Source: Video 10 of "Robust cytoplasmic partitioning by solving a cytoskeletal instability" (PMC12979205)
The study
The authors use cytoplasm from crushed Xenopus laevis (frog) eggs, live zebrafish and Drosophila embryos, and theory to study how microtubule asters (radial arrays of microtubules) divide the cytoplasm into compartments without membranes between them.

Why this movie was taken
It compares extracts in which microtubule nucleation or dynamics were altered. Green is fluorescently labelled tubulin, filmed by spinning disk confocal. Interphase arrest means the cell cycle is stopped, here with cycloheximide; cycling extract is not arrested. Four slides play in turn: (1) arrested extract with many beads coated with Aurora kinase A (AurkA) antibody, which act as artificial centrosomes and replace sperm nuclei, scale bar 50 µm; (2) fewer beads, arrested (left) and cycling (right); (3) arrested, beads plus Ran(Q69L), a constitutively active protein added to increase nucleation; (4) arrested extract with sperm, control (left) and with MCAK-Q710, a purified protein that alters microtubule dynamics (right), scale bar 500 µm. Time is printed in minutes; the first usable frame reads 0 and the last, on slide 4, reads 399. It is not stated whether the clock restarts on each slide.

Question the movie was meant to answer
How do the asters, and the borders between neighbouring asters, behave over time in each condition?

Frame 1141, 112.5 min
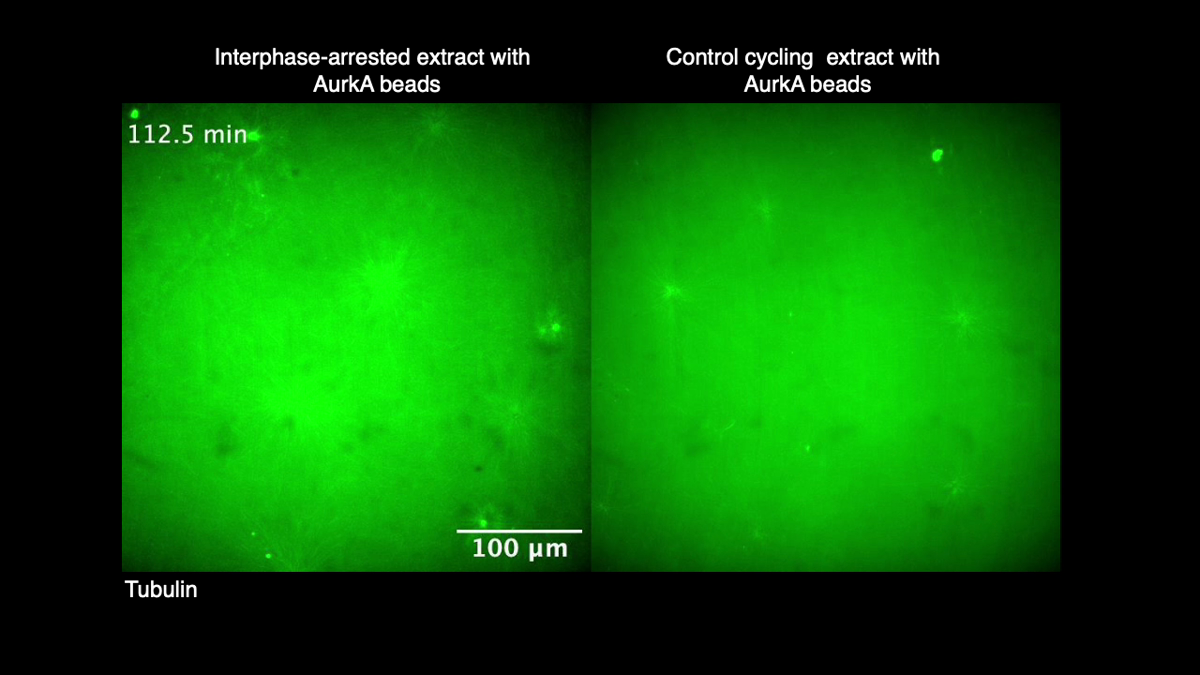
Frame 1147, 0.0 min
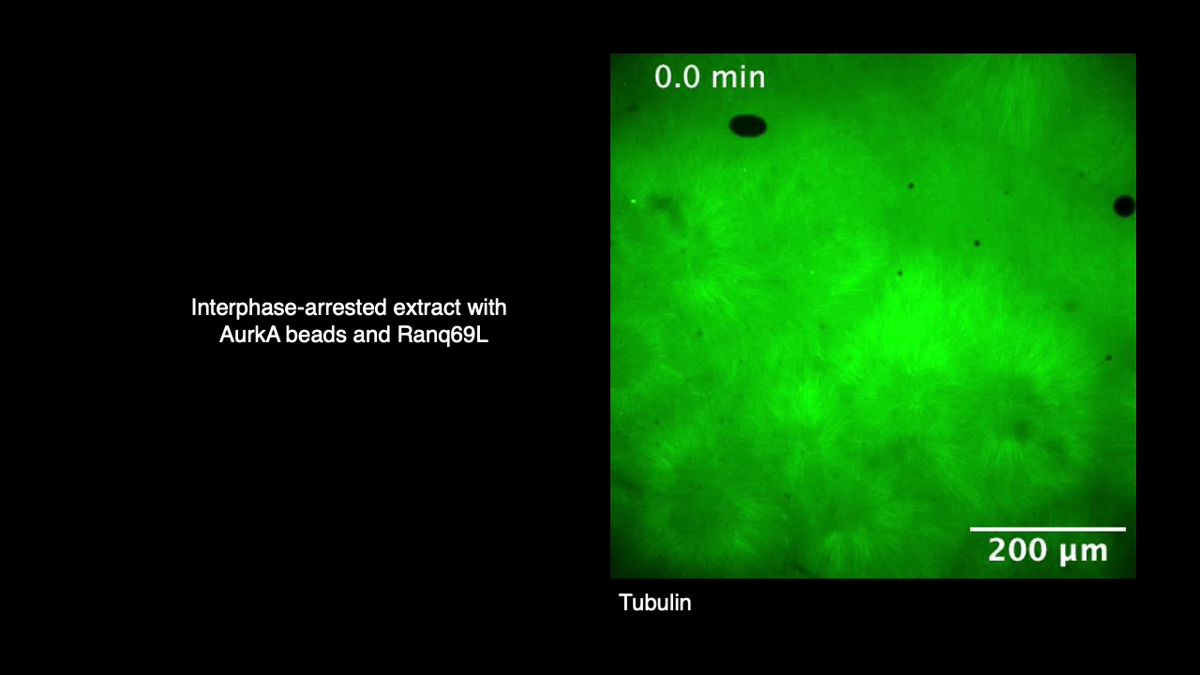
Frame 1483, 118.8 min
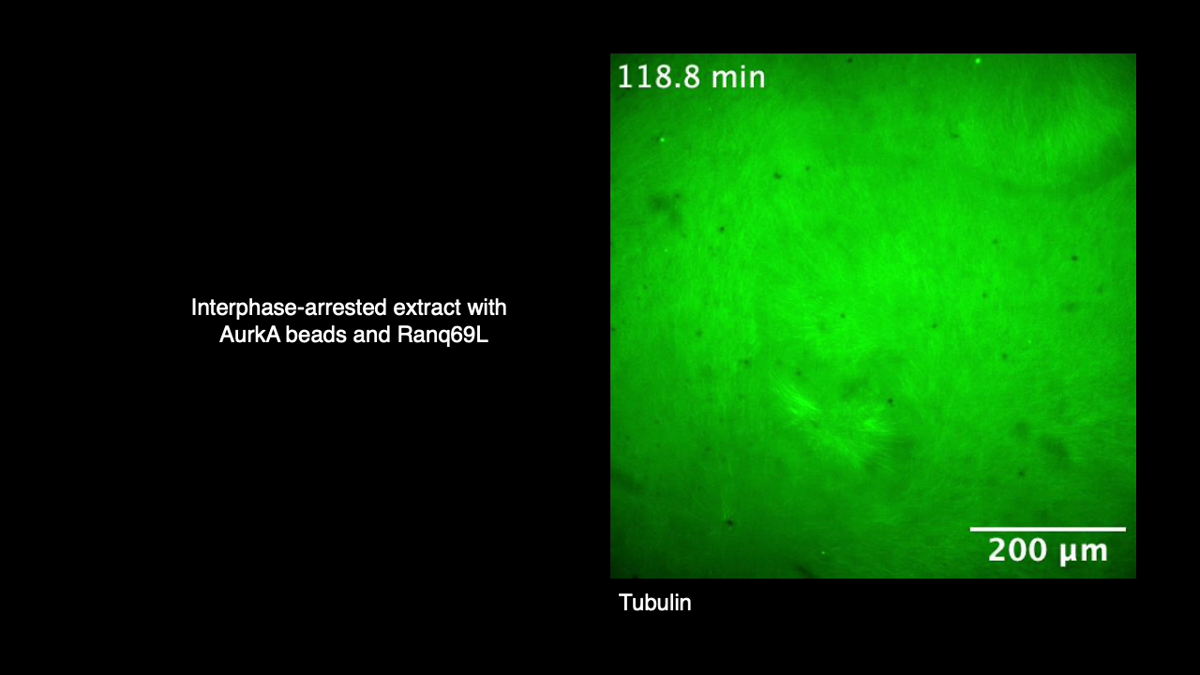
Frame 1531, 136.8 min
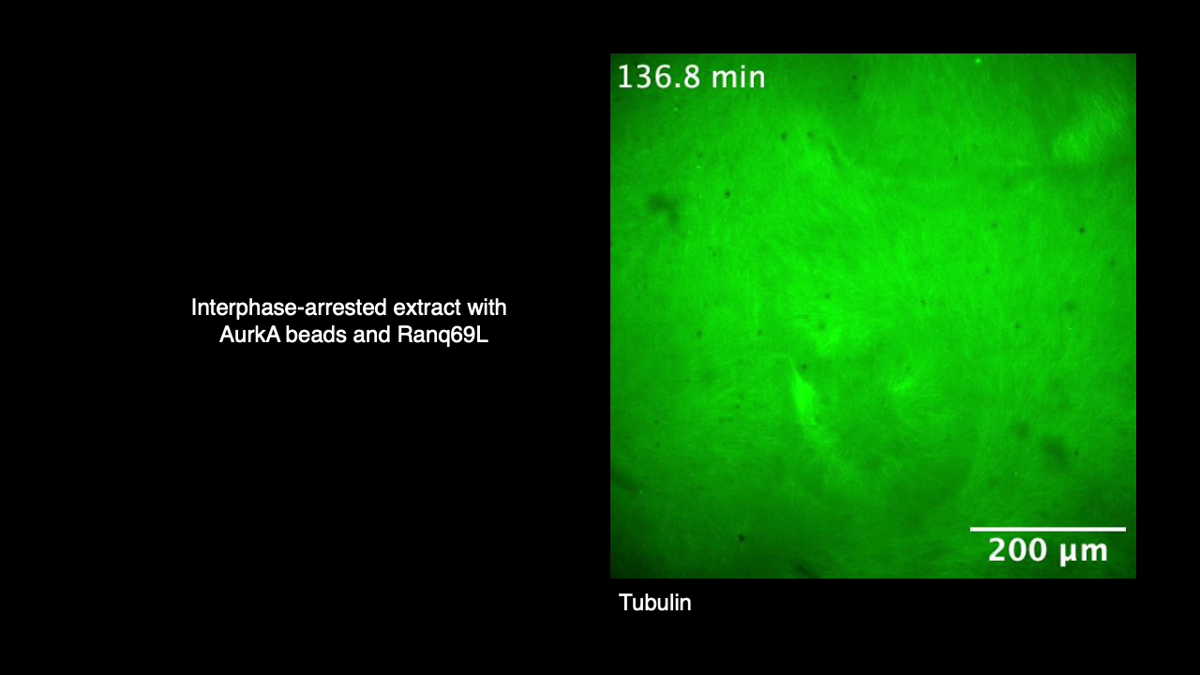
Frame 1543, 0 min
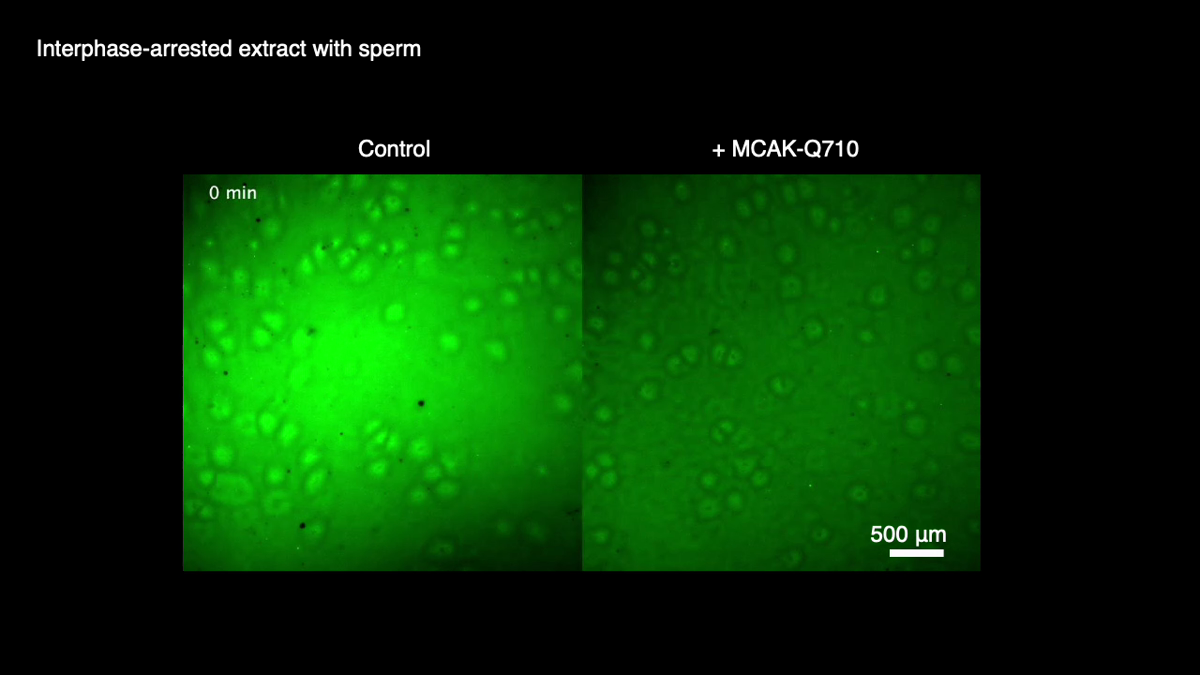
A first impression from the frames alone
The remnant of a stalled border becomes the source of a second expanding domain. Seen: after the first invasion nearly evens out the network, bundles condense near the old stalled boundary from about 111 min. They form a small ring fringed by radial microtubules at about 122 min, and a dim border moves outward from it at roughly 4 µm/min, faster than the first edge. One side meanwhile tightens into a pointed wedge. Inference: aligned or crosslinked microtubules left at a border may act as a dense template for Ran-driven branching, or as a dynein focus, so a failed border would seed the next domain. Invasion would then not end in one winner. A bead out of plane, or a hollow opened by contraction, is the main alternative.

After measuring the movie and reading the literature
Old aster border condenses as dim gap opens
In one event in one frog-egg extract movie, microtubules near a vanished border between asters gather into a small ring and a bright wedge while a dim patch spreads to one side, and nothing measured shows that the patch is a new aster growing from the old border.

The decisive tests, microtubule polarity and bead position, cannot be run on this tubulin-only movie, and the event occurs once in the one Ran(Q69L) movie. Within those limits the event is real, but the claim that an old border is the source of a new domain is not supported.

In slide 3, asters made with AurkA beads and Ran(Q69L) invade one another until, by about 100 min, the dark lanes between them have nearly gone. From 104-108 min, speckles and bundles gather near the lower end of a former lane, where it met a third, lower-left bead aster. They form a small hollow ring, clearest at 115-122 min, and a wedge that brightens into saturation. To the right a dim crescent spreads; its edge moves about 3.8 µm/min in the one sector of four where tracking is clean, against 0.6-1.6 µm/min for the earlier lane. Timing, place and speed largely hold.

The picture of an aster growing outward does not. The crescent is one-sided and 3-6% dimmer than the network outside. The ring's fringe is no more radial than the null, and fibres in the crescent show no consistent radial order, while those just outside lie along its edge; the same measure detects a visible bead aster. One particle just ahead of the lower-right edge already moved at 3.6 µm/min before the ring existed and at 4.4 µm/min afterwards, so there the edge matches a pre-existing flow. Against flow as the whole answer, a particle at the upper right moved only 1.4 µm/min rightward and texture on the right about 0.5. Nor did I measure an inward contraction. An apparent earlier edge does not clearly beat its control.

Slide 2 offers a useful comparison: with AurkA beads but no Ran, one bright border line and junction condense into a clump without an expanding dim domain (by eye, as the automatic size was noisy). Condensation of border material therefore needs no added Ran. A brush at slide 3's upper-right border also pulls away late beside a dark gap.

I favour, at about 45%, leftover bundles condensing while the network separates from them. The main rival is a plus-end-in focus with a cleared zone, as described in centrosome-free extract (PMC12516129). A hidden bead cannot be excluded.

The source paper's text describes only invasion here, and Fig. 3f stops at 72 min. The event appears unreported, but its ingredients are known and the movie ends before it resolves.

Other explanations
1. Plus-end-in focus with a microtubule-depleted zone (about 22%). For: a bright focus in an expanding dim zone within an even network is the published look; the slow right-hand texture allows local clearing; border lines carry passenger complex. Against: one-sided; the source paper reports that complex disassembling on invasion; no EB1 or Aurora B channel.

2. Out-of-plane or newly active bead (about 15%). For: dark dots sit at the wedge tip from 72 min and near the ring's upper right from 115 min; AurkA-Ran asters are dim at the centre. Against: no dot in the ring centre; similar dots lie all over the field. No bead channel, so not excluded.

3. Advance of the lower-left bead aster with the ring as debris behind (about 8%). For: along two lines an earlier edge moves 3.5-4.0 µm/min at 79-104 min and 3.5-4.4 later. Against: the path finder forces continuity; mean path contrast is not clearly above shifted paths (0.079 against null 0.015 ± 0.035, max 0.080; 0.102 against 0.047 ± 0.053, max 0.102); contrast is near zero at 104-112 min; the bead's star had faded by about 104 min.

4. First reader's template, a border remnant seeding a Ran-driven branching domain (about 7%). For: place and order of events. Against: flow at edge speed at one site, no radial order through the domain, condensation without Ran. The edge is below the 19 µm/min plus-end speed, which does not itself exclude a branching wave.

5. Artefact (about 3%): fixed spots stay fixed; some straight edges in the crescent look like compression blocks, and the dark spot at (872,465) is a fixed blemish.

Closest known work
PMC12516129 (opened, passages), nearest: interphase Xenopus extract. Same: an even network develops circular microtubule-depleted zones that expand around a bright focus; some microtubules persist there and form an aster without a centrosome. Needs MKLP2 and Aurora B, not dynein. Different: no Ran(Q69L), no beads, early, random sites. Left as new: 1 late event at an old border junction in a Ran(Q69L) network, one-sided, of unknown polarity.

PMC10881172 (opened, passages): Ran-driven branched arrays refocused into poles by dynein. Different: M-phase, squashed samples, no border or dim domain.

PMC4764591 (abstract only): stabilised microtubule networks in extract contract, proposed through dynein minus-end clustering. Different: stabilised microtubules, no aster border.

PMC5207775 (abstract only): asters grow as travelling waves by autocatalytic nucleation. Different: no seeding by an old border.

Field 2019, Nguyen 2014 and Cheng and Ferrell 2019 were met only as cited inside PMC12516129: Aurora B beads and antiparallel bundles clear nearby microtubules.

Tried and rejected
- Front tracking along y=430 locked onto a fixed dark spot and was discarded (line 1).
- Continuity of an earlier edge with the later one: not clearly above shifted-path controls, so not relied on.
- Automatic clump size on slide 2 fragmented the border: major axis 65 µm at 38 min, 68 at 53, 79 at 98, 33 at 112, no steady trend; condensation there rests on the images.
- Texture velocimetry is only modestly above null at several sites.
- 3 of 4 edge sectors jump between features.
- Videos 5, 6 and 8 were seen as sparse contact sheets; a brief or small event could be missed.

